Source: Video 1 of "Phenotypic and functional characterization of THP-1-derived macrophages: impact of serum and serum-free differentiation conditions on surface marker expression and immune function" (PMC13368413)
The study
The authors turn the human monocytic leukaemia line THP-1 into macrophage-like cells with PMA, varying dose, timing and serum, and compare surface markers and functions, including responses to NM-401, a rigid multi-walled carbon nanotube.

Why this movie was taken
It appears to be the live imaging that accompanies the fixed-cell confocal work. NM-401 was dried as a layer in a well; differentiated cells were seeded on top, left to adhere for 1 h, then filmed overnight at 37 °C and 5% CO2. Single panel, transmitted light (633 nm laser, x20 objective), no fluorescent marker; the paper describes NM-401 as black in these images. Printed clock 05:21 to 13:53, read as hours:minutes post-exposure. Scale bar 10 µm. Unsure: serum or serum-free medium, PMA regimen, and exact match to the paper's figure panels.

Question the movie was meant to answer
How do the macrophages behave towards NM-401 over several hours, and does the position of the particles relative to the cells change?

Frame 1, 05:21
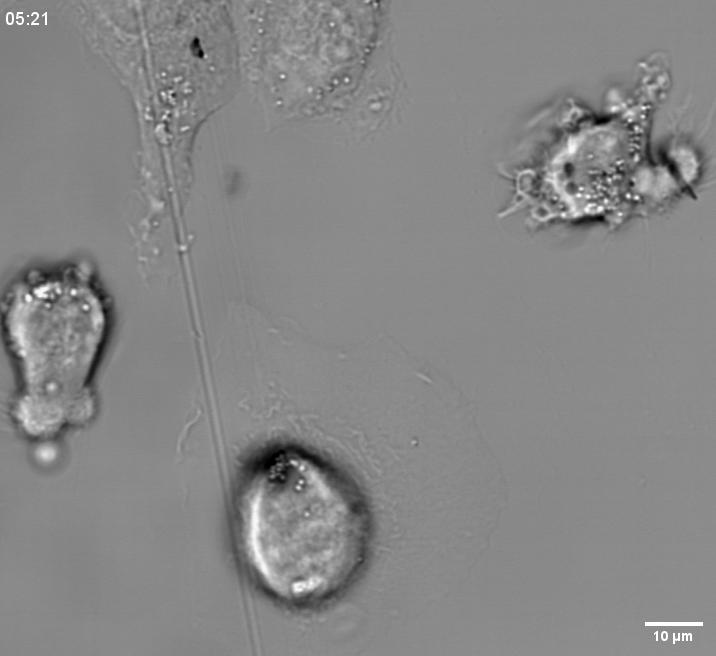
These are THP-1 monocytic cells that PMA has pushed out of the cell cycle and into an adherent, macrophage-like state. Such cells explore a surface with actin-driven lamellipodia and filopodia, bind particles through surface receptors, and engulf them into phagosomes that fuse with lysosomes. Rigid NM-401 tubes test that machinery, because in other macrophages fibres too long or stiff to enclose can stall uptake and damage membranes. The experiment asks whether cells reach, move or take in this material over hours.

More than five hours into exposure, the population is mixed. Two neighbouring cells are spread thin, and one has a compact black particle within its outline, probably NM-401 already captured, though one transmitted-light plane cannot separate inside from on top. The tall, rounded cell below them extends a broad, very thin lamella, so it is well attached despite its domed body. Another cell, rich in refractile granules (vesicles or lipid droplets), bears ruffles and fine spikes, and a dark rod crosses its rounded protrusion, possibly a tube bundle being engaged. The blebbed cell at the far side is contracted, through either motility or stress. The long, pale, straight line is probably a scratch in the substrate, since NM-401 should look black.

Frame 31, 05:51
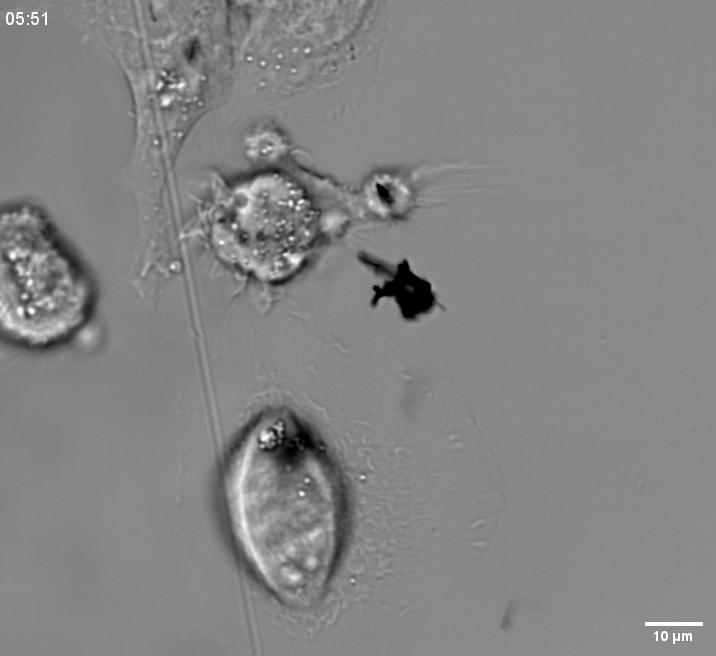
The granule-rich macrophage is migrating and towing its captured rod behind it, so the rounded protrusion noted earlier is its rear. It travels about 55 µm in 30 minutes, slowing midway, with ruffles and spikes ahead and fine retraction fibres behind. Actin-driven protrusion and myosin contraction probably power this. By 05:51 the neck has stretched thin, leaving a dark particle in a tethered knob; uptake of the rod is still unproven.

A large black agglomerate, probably NM-401, enters below the cells at 05:29 and moves about 55 µm in 20 minutes while the scratch stays put. Its projecting rod first lies at the rim of the domed cell's lamella (05:31–05:37). At 05:49–05:50 a short granule-filled process from the macrophage reaches the rod's tip, then withdraws. The macrophage therefore does probe the material, but this late contact cannot explain the earlier travel; unseen tethers or fluid flow remain possible.

The domed cell elongates as a dark body shifts round it. At 05:33–05:37 the body stands out beyond the cell's flank, so it is probably particle material on the surface. The blebbed cell sends out brief processes, shifts and becomes compact, favouring motility over lethal stress.

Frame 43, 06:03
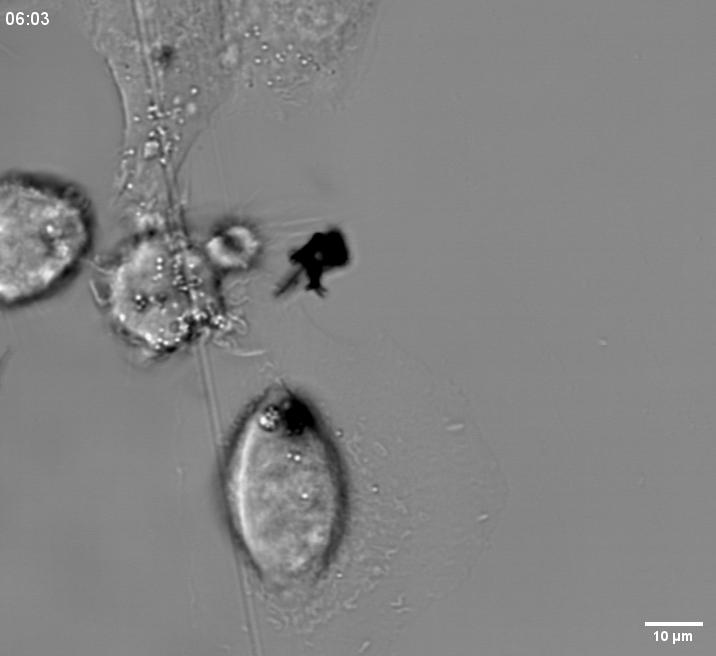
The granule-rich macrophage is now reeling in its tail. The neck that had looked close to snapping shortens instead, and the knob closes from about 21 to 15 µm from the cell centre until it abuts the body, probably through myosin contraction and release of rear adhesions. The knob's rod fades after 05:59, but tilt or defocus could explain that as well as uptake.

The agglomerate follows the cell for a net 16 µm or so and repeatedly touches the tail. Its projecting rod meets the knob at 05:54–05:55, then swings away by 05:56. At 06:02 the whole piece lies about 6 µm nearer, blurred and against the knob, and a minute later it has moved partly back. Adhesive contact with the tail, together with fine retraction fibres running toward the piece, strengthens the tether explanation over flow, but the grip is brief and reversible.

The macrophage meets its spread neighbour's tail by 05:55 and then turns along it. That neighbour's clustered granules disperse down the process toward the contact, probably by microtubule transport or cytoplasmic flow; transfer between the cells is not shown.

The domed cell stays put while its dark patch swings down one flank and returns to the tip, so the material remains cell-associated.

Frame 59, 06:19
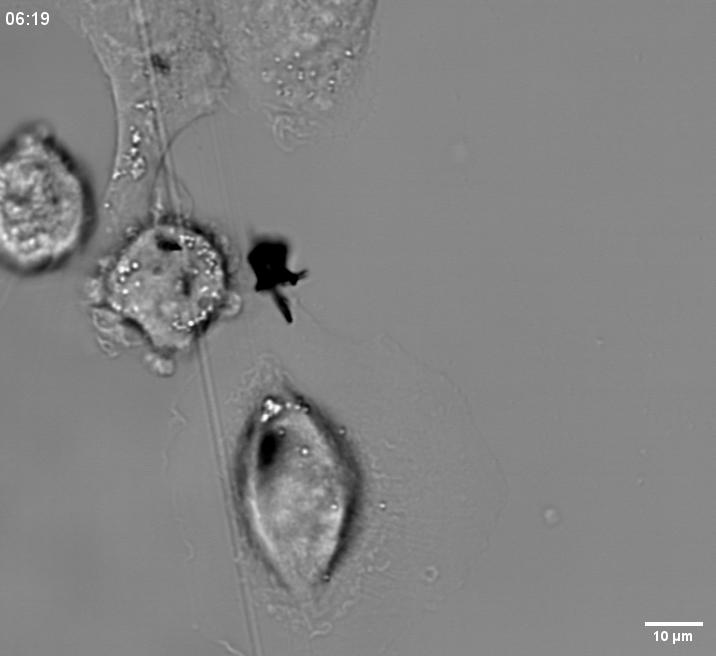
The granule-rich macrophage has taken its tail back into the cell body. The neck widens by 06:11, granules move into the former knob, and by 06:19 the cell is rounded and nearly stationary, with rounded ruffles or blebs on several sides. This suggests loss of front-rear polarity, probably as cortical contraction pulled the released rear inward. The dark rod becomes distinct again from 06:08 and stays near the same margin, so its earlier fading was probably tilt or defocus, not uptake. It travels with the cell, but internalisation is still unproven.

The agglomerate first turns its projecting rod toward the macrophage. At 06:14–06:15 the macrophage extends a thin ruffled process across the gap to the rod, and the piece swings through roughly a right angle and lands about 7 µm nearer. By 06:19 it has closed from about 27 to 18 µm from the cell centre. Because the cell barely advances, ruffle capture and pulling probably drive this, though flow is not excluded.

The spread neighbour's tail narrows and its granules regroup away from the contact, reversing their earlier dispersal. The domed cell tapers as its dark patch slides across the tip to the other flank.

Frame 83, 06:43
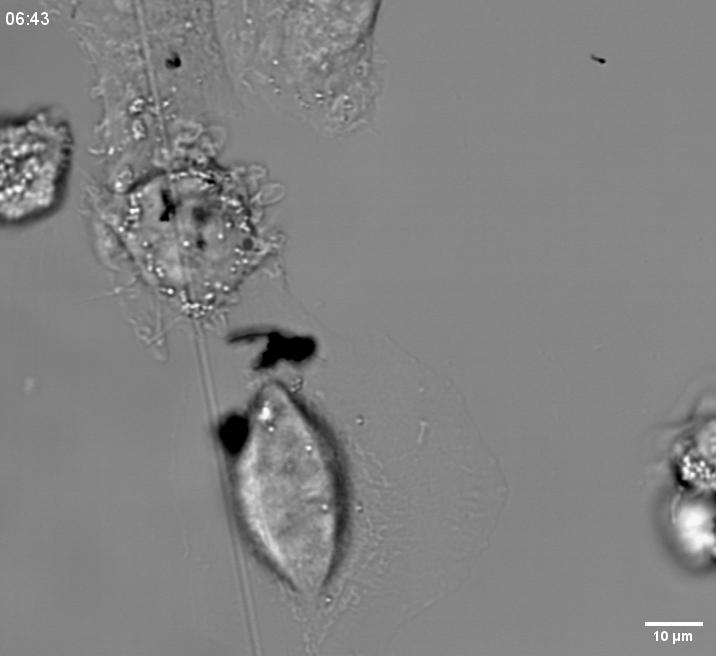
The agglomerate reaches the granule-rich macrophage but is not taken in. It abuts the cell margin from 06:21, then turns through roughly a right angle and moves about 14 µm away, ending beside the tip of the domed cell. The macrophage's pull, if that is what brought it in, did not hold. Its path follows the domed cell's lamella edge inward, so retrograde actin flow there may now be dragging it, though drift or mechanical pushing remains possible.

The domed cell's dark patch slides to the tip and then down its flank, sharpening into a black body that again protrudes beyond the outline. This supports surface-attached material, probably NM-401, rather than a phagosome.

The macrophage's rod rotates but stays well inside its outline, consistent with uptake without proving it. The macrophage presses over its neighbour's tail, elongates, then rounds up with ruffles all around. The formerly blebbed cell touches it around 06:25–06:31 and withdraws, confirming motility. From 06:29 another granular cell and a bright rounded body enter the opposite side.

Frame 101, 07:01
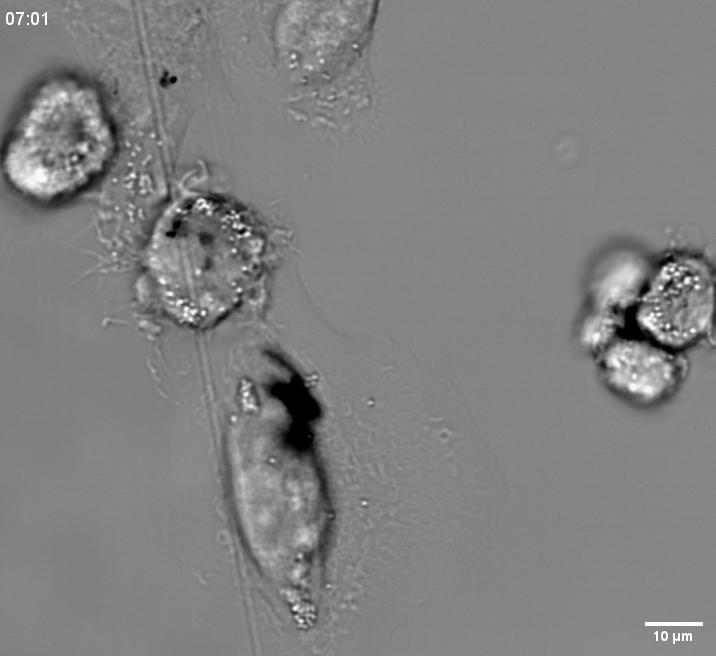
The domed cell is gathering black material, probably NM-401, onto its tip. The agglomerate barely moves until 06:49, then turns its rod and creeps about 5 µm inward onto the cell's shoulder by 06:57. The flank-bound body meanwhile moves up to the tip, crosses it from 06:52 and joins the agglomerate by 06:59. Rearward actin flow could carry the agglomerate inward, but it does not explain a body travelling forward up its flank, so local membrane or cytoskeletal pulls fit the pair better; no engulfment is visible. Granules cluster at both ends of the cell, and a granular process grows from the pole opposite the particles.

The bright body noted earlier proves to belong to a cluster of rounded cells around a black core, probably shared NM-401. The cluster travels roughly 35 µm by 06:58, turning as it goes, then backs up. Its ruffled, granule-rich member leads until 06:55 and lies on the side toward which the cluster later returns, so it may be pulling the group; flow of a loosely attached cluster remains possible.

The granule-rich macrophage stays rounded and keeps its rod within its outline.

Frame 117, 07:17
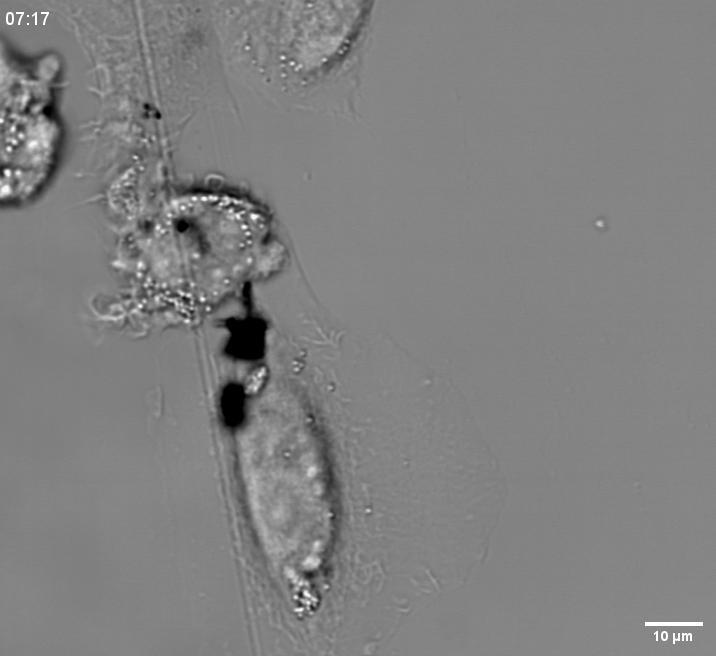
The domed cell's hold on its black material proves reversible. The joined mass splits between 07:06 and 07:09: the smaller body swings quickly across the tip and settles on the opposite flank, while the forked agglomerate advances about 14 µm, touches the granule-rich macrophage with a rod by 07:15 and still presses there at 07:17. Because the domed cell stays put, competing pulls from both cells, or loose pieces swinging on membrane attachments, fit better than steady rearward actin flow gathering the particles. Neither piece is visibly engulfed.

The macrophage stays in place but gives up its rounded shape after 07:09, becoming angular and spreading ruffles toward its neighbour, probably through renewed actin protrusion. Its own dark rod stays inside. The small particles over the spread neighbour move about 6 µm toward the macrophage, perhaps by transport within that cell.

The rounded cluster turns and leaves the field carrying its black core, its ruffled member ahead, consistent with that cell pulling the group.

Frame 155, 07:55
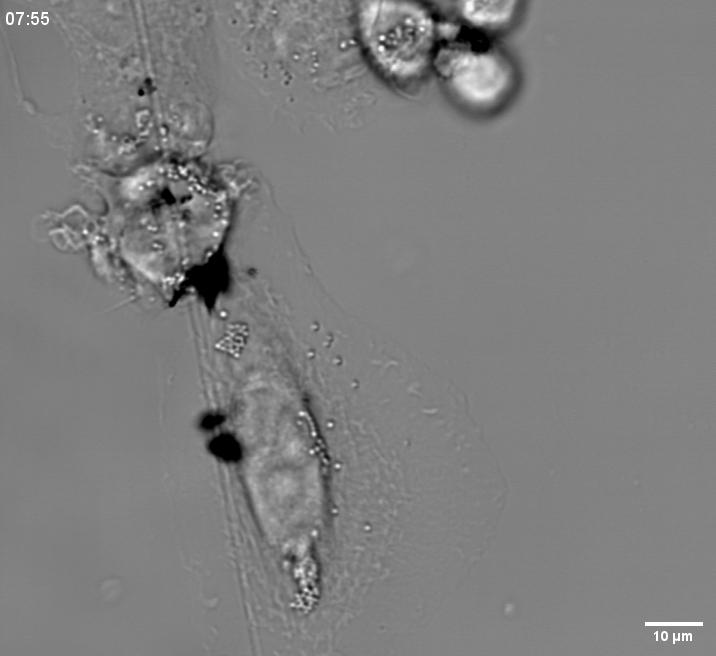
The granule-rich macrophage wins the agglomerate and now holds it firmly, but has not engulfed it. Until 07:30 the agglomerate touches the cell mainly by its projecting rod. By 07:36–07:42 it has advanced and swung so that a rod lies along the cell margin, and it then shifts about 4 µm with the cell. Loose dark pieces sweep past in single frames at 07:32–07:38 while the agglomerate stays, so flow alone poorly explains this lasting contact. Receptor binding and actomyosin pulling are likely; the bulk and rigid rods may be hindering closure of a phagocytic cup.

The macrophage's own rod opens into a branched, then two-part shape while staying central, ringed by granules. This is probably reorientation of internalised material rather than breakage, though one plane cannot prove either.

The domed cell flattens somewhat, bringing two pale rounded regions into view, probably two nuclei or nuclear lobes. Its remaining black body slides about 7 µm rearward along the flank, appearing as two pieces from 07:52. A rounded cluster, probably the earlier one, returns with its black core and reaches the far spread cell's margin.

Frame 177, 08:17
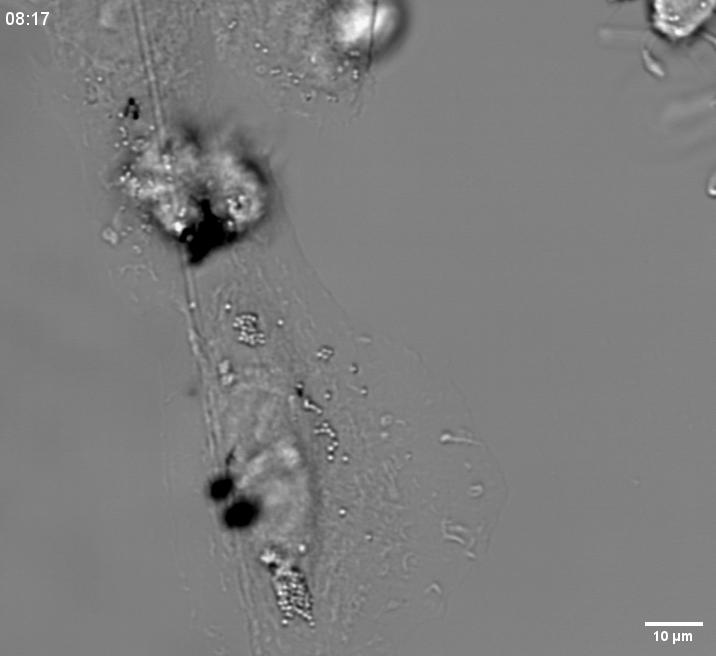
The granule-rich macrophage is drawing its captured agglomerate inward, possibly attempting to wrap it. It keeps ruffling around most of its margin until about 08:10, then pulls in those ruffles. By 08:17 it is compact, taller and two-lobed, with the agglomerate in the cleft. Actomyosin contraction could be pulling material inward while membrane advances around it, but part still projects, so engulfment is not complete. The central rod now abuts or overlaps the agglomerate, and defocus prevents telling which.

The domed cell's two attached bodies slide about 12 µm further along its flank toward the rear granules. This sustained movement revives the rearward actin-flow reading I had weakened, although reshaping of the cell body could contribute. Small ruffles appear across the outer lamella.

The rounded cluster breaks up by 08:02: one member stays at the far spread cell's margin, while the others carry the black core out of view. The granular member leads again, supporting active pulling within a separable group, though flow remains possible.

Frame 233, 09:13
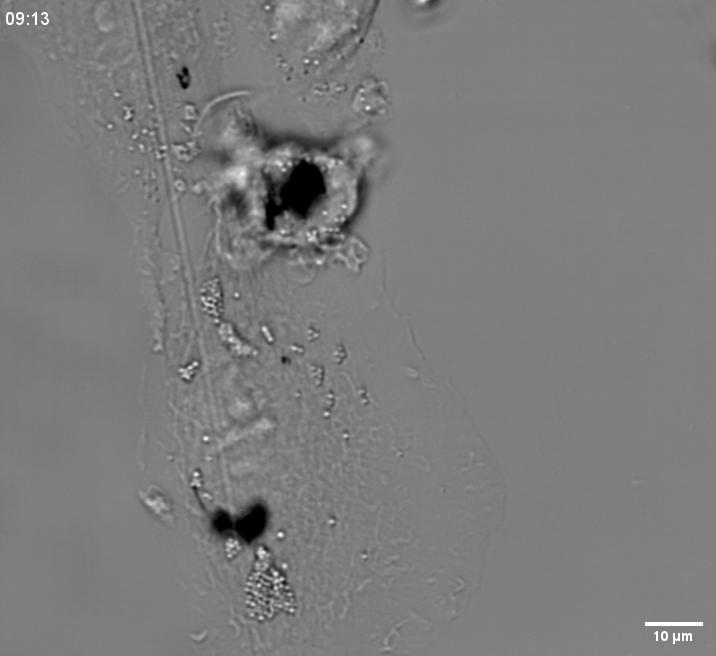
The granule-rich macrophage has probably finished taking in the agglomerate. By 08:26 most of the black mass lies within the cell outline, with its base still at the margin. The cell then shifts about 14 µm between 08:26 and 08:36, ruffling ahead, and the mass travels with it. By 09:04 the mass sits centrally, with cytoplasm and granules on every side, probably after membrane advanced around it and actomyosin pulled it inward. One plane still cannot exclude material riding on top. The bulk and stiffness I suspected of hindering closure seem to have delayed uptake rather than prevented it. Persistent ruffling and migration show that the loaded cell remains active. The smaller dark piece beside the mass may be its earlier rod.

The domed cell flattens until its raised edge is barely visible, while its lamella stays spread. Its two attached bodies creep a few micrometres and now adjoin the rear granules, with no clear engulfment; the front granules move toward the macrophage. A rounded cell beside the macrophage at 08:45 is gone by 08:54, suggesting loose attachment.

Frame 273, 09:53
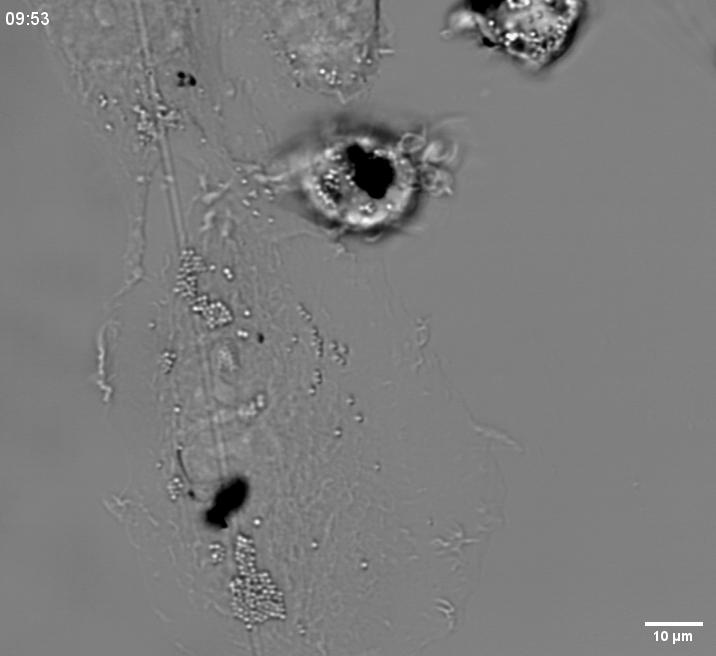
The loaded macrophage keeps migrating with its NM-401, so uptake has not stopped its motor. It advances about 10 µm by 09:26 with ruffles ahead, slips back about 4 µm by 09:33, then regains the ground by 09:40, alternating between rounding and ruffled spreading. Stretched retraction fibres toward its spread neighbours suggest that adhesions at the rear resist actin-driven advance.

The agglomerate turns and shifts off-centre but stays within the outline through these shape changes, strengthening the case for internalisation. The smaller rod separates from it toward the rear among granules, so the two are probably held separately.

Another granular cell carrying black material, perhaps from the earlier cluster, visits repeatedly. Around 09:46 a process links it to the macrophage, whose mass lies near that margin; by 09:53 it has withdrawn, with no visible transfer.

The now-flattened domed cell's two bodies pivot around each other and shift only a few micrometres, so their rearward movement has stalled. They remain cell-associated without clear engulfment.

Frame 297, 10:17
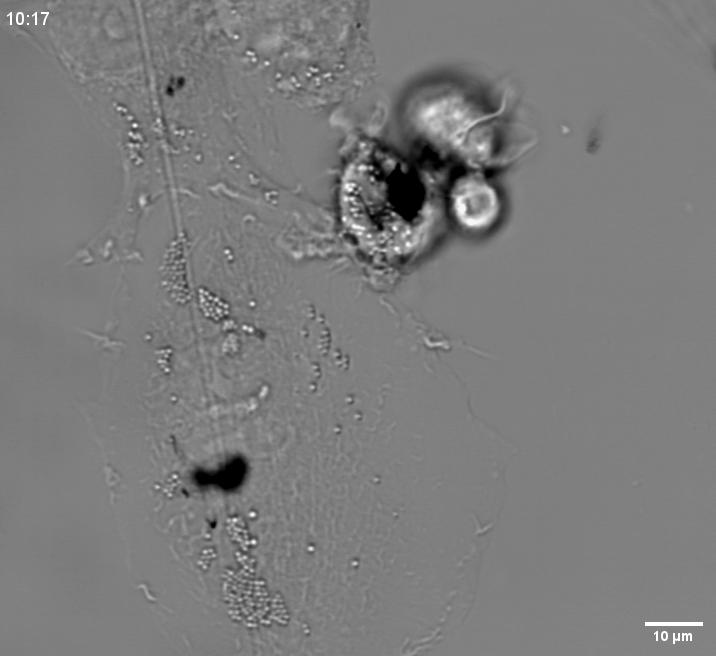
The loaded macrophage keeps testing new directions without committing to one. By 10:01 it pushes a broad, granule-poor lamella away from its spread neighbours. By 10:05 the cell has pulled this back, leaving straight retraction fibres, so contraction probably overcame weak front adhesions. After rounding by 10:09 it spreads again, for a net shift of only about 7 µm. The agglomerate stays within the outline throughout, again favouring internalisation.

The visiting granular cell returns by 10:09 with a rounded companion around a black core, supporting its origin in the earlier cluster. It touches the macrophage by 10:13, and by 10:17 the group presses against the side holding the agglomerate. This could be cell adhesion or a grip on shared NM-401. The core is blurred, so it may lie higher, and no transfer is shown.

The domed cell's main black body turns and moves about 5 µm away from the rear granules, leaving a small fragment near them. This reversal counts against steady rearward actin flow; changing cytoskeletal pulls fit better.

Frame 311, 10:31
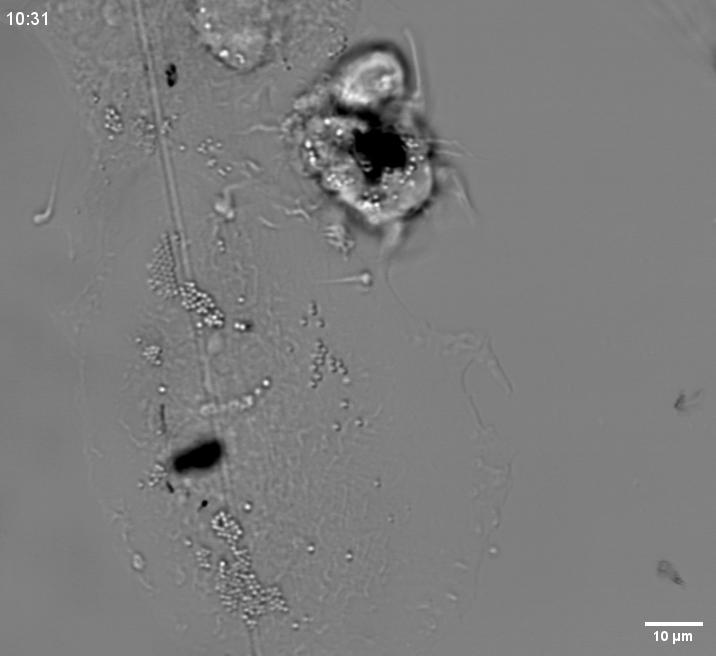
The loaded macrophage keeps its NM-401 when the granular visitor lets go, so their contact was a reversible grip, with no visible transfer. By 10:19 the visitors have separated with their own black core, while the macrophage extends a ruffled process toward them. It then spreads broadly, and the agglomerate reorients among its granules, probably as the cytoskeleton reshapes around it. The smaller dark piece appears joined or overlapped with it by 10:29, though one plane cannot tell which.

The granular cell comes close or touches again around 10:24, then moves out of view. At 10:27 its rounded companion has left it and lies out of focus between the two cells, and by 10:28 it rests on the macrophage's margin. The macrophage has slipped back about 8 µm from 10:26 to 10:28, then moves about 12 µm toward the new arrival in three minutes, trailing fine fibres. Release of strained adhesions would explain this speed, although the attached cell may also be pulling.

The domed cell's black body rotates and moves another 5 µm from its former rear position. The nearby fragment and rear granules shift a few micrometres similarly, so cell-body movement may carry part of this load.

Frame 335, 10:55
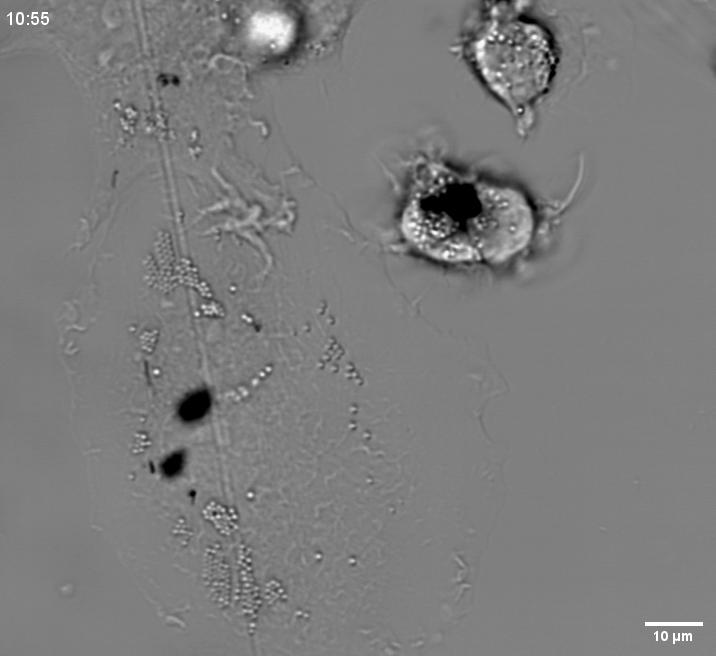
The loaded macrophage detaches from its companion and moves away from its spread neighbours, keeping its NM-401. The rounded companion lets go by 10:35 and ends over the far spread cell. At 10:36 the returning granular visitor reaches the macrophage with a long, thin process; by 10:37 it has gone, so this contact too is brief, with no visible transfer. The macrophage rounds with small ruffles or blebs by 10:39, slips back about 8 µm by 10:43, then makes curled ruffles and advances for a net 20 µm or so. Fibres toward the neighbours at 10:43 and 10:47 suggest rear adhesions again oppose advance until they release. The agglomerate stays within the outline through these reversals, further supporting uptake. By 10:55 a granular cell, probably the same visitor, extends a process toward the macrophage without touching it.

The domed cell's main black body splits between 10:39 and 10:43 into two, which separate from about 6 to 11 µm. They were probably its two earlier bodies, briefly joined or overlapping. Nearby granules move less and do not separate the same way, so local cytoskeletal or membrane pulls now explain this better than the whole-body movement I suggested. Neither piece is clearly engulfed.

